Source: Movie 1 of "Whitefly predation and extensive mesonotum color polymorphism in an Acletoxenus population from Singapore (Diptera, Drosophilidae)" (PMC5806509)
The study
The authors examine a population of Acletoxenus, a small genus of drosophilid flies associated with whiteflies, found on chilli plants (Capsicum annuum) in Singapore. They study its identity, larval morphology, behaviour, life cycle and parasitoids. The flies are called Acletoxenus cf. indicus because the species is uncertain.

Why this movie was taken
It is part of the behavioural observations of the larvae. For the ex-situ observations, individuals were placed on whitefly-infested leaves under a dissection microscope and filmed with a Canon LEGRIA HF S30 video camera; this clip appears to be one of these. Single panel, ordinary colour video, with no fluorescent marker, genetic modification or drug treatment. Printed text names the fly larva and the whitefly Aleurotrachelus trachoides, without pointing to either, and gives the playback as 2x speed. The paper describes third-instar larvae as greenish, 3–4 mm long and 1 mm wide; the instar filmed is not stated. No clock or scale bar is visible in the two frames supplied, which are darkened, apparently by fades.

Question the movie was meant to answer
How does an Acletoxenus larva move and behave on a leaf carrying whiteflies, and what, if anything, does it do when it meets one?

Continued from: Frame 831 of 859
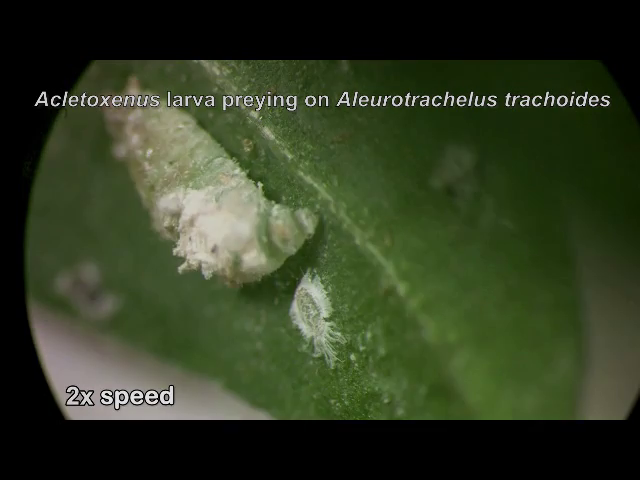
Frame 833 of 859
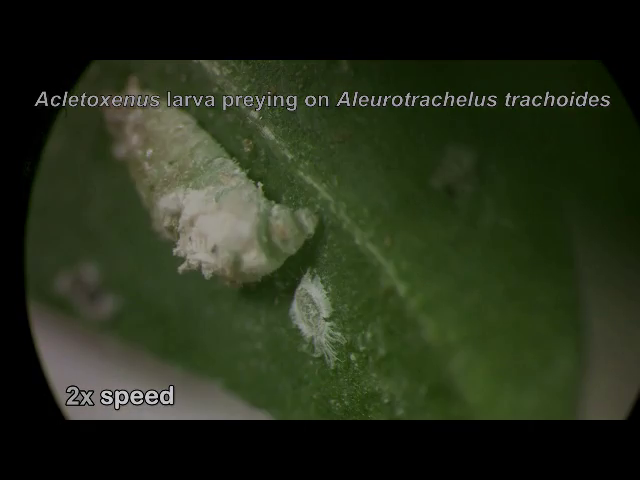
The larva does nothing new: its head end stays bent toward the vein, its segment folds and wax clumps keep their places, and the discarded whitefly lies as it was left while the clip fades further. Two frames cover only about 0.15 s of real time at ordinary video rates, so even a living larva might show no change here. If the frame is held, as I suspected, the stillness says nothing about rest, satiety or renewed searching.

What stands is the sequence already seen: long contact with the prey, pulling it from the leaf, turning it at the head, then letting it go. That is a fuller response than chance contact and fits predation, but the mouth-hook stab and the drinking, which the authors describe, stayed hidden under the larva's wax-covered front.

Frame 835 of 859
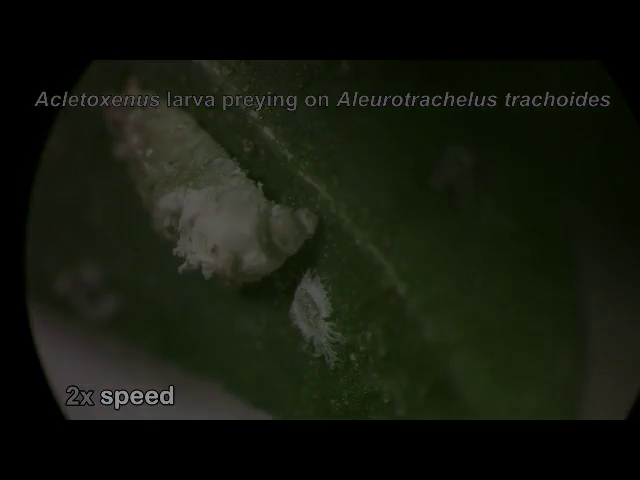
The larva makes no visible move as the clip fades: its narrow front segments stay bent toward the vein, the wax clumps and folds behind them keep their places, and the discarded whitefly is not touched again. The interval is only about 0.15 s of real time at ordinary video rates, and the picture is probably a held final frame, so this stillness cannot tell a pause in searching from rest after a meal.

The growing darkness also hides the paler detail in the whitefly's centre, so nothing here strengthens or weakens the idea that it is a drained husk. The larva's response to prey therefore rests on the earlier live footage, in which it detached, turned and released the whitefly, with fluid uptake still inferred.

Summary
A legless *Acletoxenus* larva handles a fixed, wax-fringed whitefly with its small front end, tucked beneath its wax-covered broad half. Times assume ordinary video rates. Frames 1–241 are a held still behind the title. From frame 271 to about 507 (10x, about 80–95 s of real time), the larva keeps its head against the whitefly without crawling or visibly pulling. From about 509 it pulls back and eases off three times, dragging the whitefly and the leaf beneath it slightly each time. A fourth, sustained pull (about 595–655, 2x) ends at 655–659, when the whitefly tears off within about a third of a second, the leaf springs back and the larva recoils. By 731 it has turned and flipped the prey, and at 733 it holds it edge-on. By 821 it has put the whitefly down the same way up, extended its narrow front segments and swung them toward the vein. It then fades from view without returning to the prey. Body-wall muscles acting on body fluid probably drive the bending and extension, while mouth hooks, never visible, probably grip the prey.

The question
The movie answers partly. On meeting a whitefly, the larva stays with it (271–507), hauls on it (509–655), detaches it (655–659), manipulates it (659–733) and abandons it (by 821). This is directed handling and strongly fits predation. The authors' stab and drinking are not visible: the hooks and mouth stay hidden, no fluid is seen passing, and collapse of the prey is never followed. The flat, pale-centred whitefly left behind suggests a drained husk, but its body was hidden beforehand, and a puparium dislodged in the authors' second clip stays dark. Movement is answered least: the larva bends, shortens and extends, but never clearly crawls. Captions to the companion clips state that larvae crawl forward or backward by peristalsis of the abdominal segments and swing the front end from side to side, stabbing prey that they touch. How this larva found its prey is not shown.

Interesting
1. The larva detaches and turns its prey after long contact (655–733). This may open new feeding sites or follow emptying. Detachment is clear; its purpose is a guess. Filming many meals from the side and weighing prey removed before and after turning would test it.

2. Wax is densest on the larva's front half. The caption to the second clip says emptied, dislodged puparia are often glued to the body with secreted mucus; here the larva leaves its prey behind instead. The pattern is clear in this one larva; why this husk was not kept, and whether the cover protects, are unknown. Marking whitefly wax would trace it, and comparing cleaned with covered larvae exposed to ants or parasitoids would test protection.

3. Before detachment the leaf moves with each pull, most strongly beside the prey, and it springs back as the larva recoils. The larva therefore loads the whitefly's attachment until it fails. The traction is clear; that the hind body braces it by gripping the leaf is a guess, since the tail is out of view at the tear. Filming through a transparent surface and measuring the force needed to dislodge larva and prey would test it.

